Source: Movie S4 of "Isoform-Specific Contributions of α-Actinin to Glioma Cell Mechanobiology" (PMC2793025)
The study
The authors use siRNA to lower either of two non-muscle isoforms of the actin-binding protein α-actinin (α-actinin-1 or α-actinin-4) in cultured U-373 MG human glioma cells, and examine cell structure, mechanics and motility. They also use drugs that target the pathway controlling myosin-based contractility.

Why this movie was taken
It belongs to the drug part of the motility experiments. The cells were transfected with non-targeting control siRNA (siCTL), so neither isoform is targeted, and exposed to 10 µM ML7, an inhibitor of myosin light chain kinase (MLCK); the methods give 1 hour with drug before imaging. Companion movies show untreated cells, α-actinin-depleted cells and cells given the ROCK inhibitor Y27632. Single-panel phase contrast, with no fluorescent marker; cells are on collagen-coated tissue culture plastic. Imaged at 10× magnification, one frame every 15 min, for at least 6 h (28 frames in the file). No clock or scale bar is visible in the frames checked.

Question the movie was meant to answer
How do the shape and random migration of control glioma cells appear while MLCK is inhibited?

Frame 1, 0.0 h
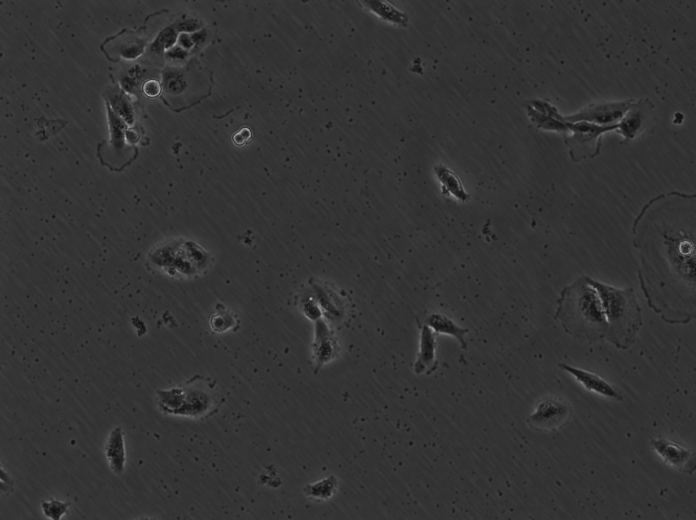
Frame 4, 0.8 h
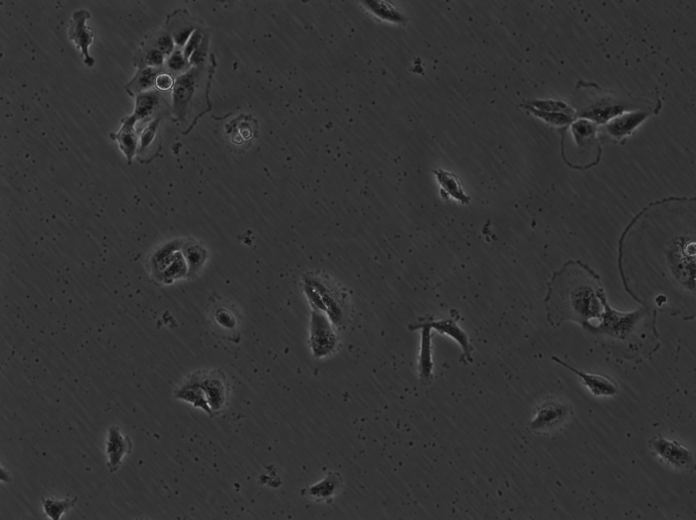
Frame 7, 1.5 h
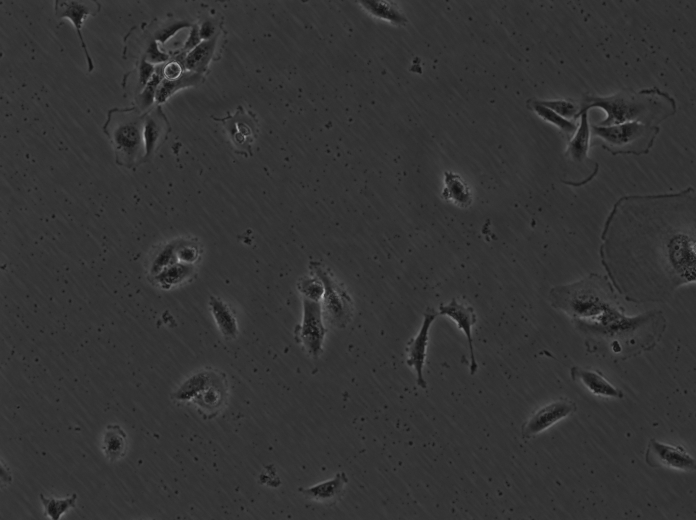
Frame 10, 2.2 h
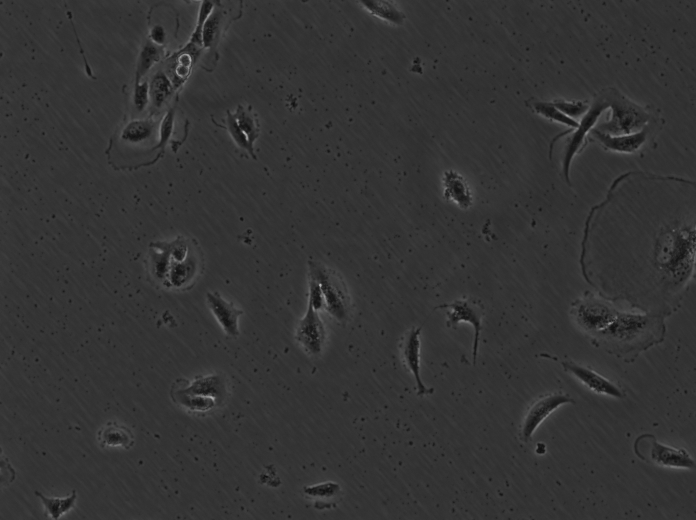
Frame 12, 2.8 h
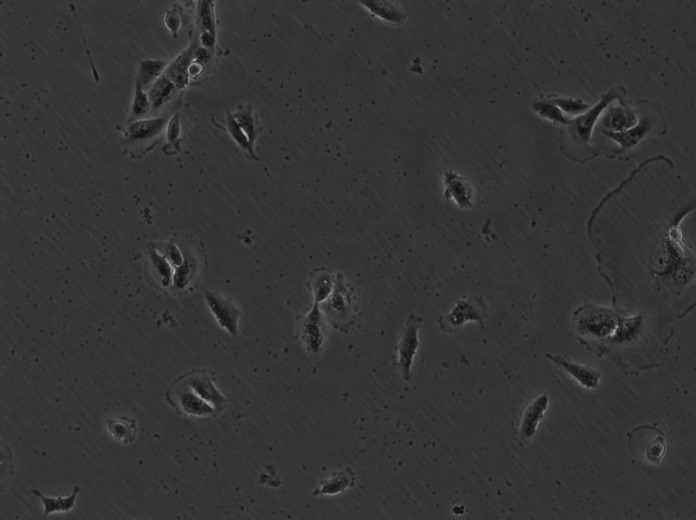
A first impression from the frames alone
A long mitotic rounding is followed by one daughter that does not spread. The cluster cell was already round at 0.0 h and split only by 1.8 h, so it stayed round for at least 1.5 h. The other cell followed from a spread state rounded and divided within roughly 0.5 to 1 h. After the slow division, one daughter probably remained as a ring-like sphere to the end, whereas the fast division's daughters flattened within about 30 min. Inference: prolonged mitosis and a failed re-entry into spreading may share a cause, such as chromosome missegregation, crowding by neighbours or sensitivity to drug. Engulfment by a neighbour is an alternative. There are only two timed divisions, and identity within the crowded cluster is probable rather than certain.

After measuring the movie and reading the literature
A dividing cell in a crowd stays round
In one glioma cell cluster, one cell stayed round for at least an hour and a half before dividing, and a round cell that is probably one of its two daughters was still round about five hours later; the movies cannot show whether the slow division, the crowding or something else was the cause.

The cause of this event cannot be tested with these movies: there is one such cell, no depth and no DNA or death marker.

When an adherent cell divides it rounds up, splits, and its daughters must spread again. The first reader saw one cluster cell stay round for long, then one daughter fail to flatten, and suggested a shared cause.

The event is probably real. The cluster mother is a sphere in frames 1-7 and two spheres at frame 8, so it was round for at least 1.5 h. That is longer than all 4 of 4 complete roundings I could time, none above about 1 h. The mother is 15 px wide and each daughter 12 px, as expected from equal division. A round body then continues to the end, about 5 h after the split. Against certainty, the object is unresolved at frame 11, its rim is lost at 13-15, and the size fit failed in nine later frames. Identity is probable only.

The contrast with 'fast' divisions is overstated. The isolated daughters took 0.5-0.75 h to flatten, and an overlooked isolated pair took at least 1.75 h.

Across movies I followed six divisions. In 2 of 2 touching neighbours, at least one daughter did not spread; in 4 of 4 isolated ones, both did. The second crowded case, in Movie S2 without drug, followed short rounding, so neither long rounding nor ML7 is necessary. This makes neighbours the leading guess, at about 40%. But the six were chosen afterwards from mixed conditions, the S2 body came loose and broke up, and the other cluster daughter, born in the same crowd, seems to have lost its sphere. The first reader's idea also survives: 1 of 1 long roundings failed against 1 of 4 short ones, and the long case is also the crowded one.

Uptake by a neighbour is possible. Rings at frames 20-24 look like a body in or on a spread cell, and entry after mitosis is published. But a comparable ring forms in an apparently single untreated cell in Movie S1.

The source paper plots speed, shows reduced pMLC with ML7, reports no dramatic shape change, and in the passages searched does not discuss division. Unequal daughter respreading after lost adhesion is known in epithelial cells. What is new is only this setting and duration, in one cell. A useful test would image membrane and DNA in depth in crowded and isolated divisions, with and without ML7.

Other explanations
(a) Uptake by a neighbour (cell-in-cell after mitosis): about 20%. For: concentric rings at frames 20-24, spread cells around it; such entry is described. Against: no depth; ring and phase halo cannot be separated; described entosis needs contractility, and ML7 visibly weakens the pMLC band; a small bright ring forms within 45 min in an apparently single untreated cell in S1, frames 16-25, so a ring alone is not specific. 
(b) Prolonged mitosis harming the daughter (missegregation, damage), the first reader's idea: about 20%. For: rounding longer than 4 of 4 others; 1 of 1 long against 1 of 4 short failed. Against: n = 1; S2 failed after short rounding; no blebbing or break-up by frame 28; no DNA marker. 
(c) The late sphere is another cell or a vacuole: about 12%. For: rim lost at 13-15, fits fail there, frame 11 unresolved, and a long-lived bright ring beside the giant cell's nucleus in this movie has no seen division. Against: small steps and daughter-like size. 
(d) ML7 alone: about 5%. For: the isolated pair took at least 1.75 h to flatten. Against: another ML7 division here took 0.5-0.75 h and the S8 ML7 division also respread; S2 failed without drug. 
(e) Re-merging into one binucleate cell: about 3%. For: 15-px blob at frame 11. Against: later fits are mostly 10-13 px, smaller than the mother.

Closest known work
Nearest opened: PMC7614879, Curr Biol 2023. Same: two daughters respread unequally, mimicked by lost adhesion in mitosis; extent of metaphase rounding did not explain it. Control ratio below 2 in 97.5% of divisions; unequal in 37% with RasV12. Different: MCF10A epithelium, measured at 20 min, resolved in the next interphase. 
PMC5505699 (opened), eLife 2017. Same: one or both daughters end in an adherent neighbour during or soon after mitosis. Different: 16HBE epithelium, mostly Cdc42 loss, entry proved in 3D; here entry is unproved. 
PMC1888687 (opened): ML-7 at 75-80 µM makes furrows regress in insect spermatocytes, little or no effect at lower dose. Here 10 µM and two spheres formed. 
PMC10104879 (abstract only): mitotic integrins weaken matrix adhesion and strengthen adhesion to neighbours. 
PMC4389791, PMC12550545 (abstracts only): prolonged mitosis alters later fate. 
Left as new: only the setting and the roughly 5 h duration in one U-373 cell under ML7.

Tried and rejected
Two automatic round-cell detectors, rejected because one missed the known mother and one gave false tracks. Radial sizing used only where the fit stayed on the object. Drift, brightness jumps and splices excluded. ML7 as sole or necessary cause: not favoured, since S2 failed without drug and 3 divisions with ML7 respread. A ring near the giant cell's nucleus and bright bodies carried on cells in S5 had no seen division; they warn that persistent bright rings are not specific. A round cell in S1, frames 1-3, spreads without a seen division and was not counted. S6 opened: changing focus, no clear division in sampled frames. S3, S7, S9 not opened (limit of five).

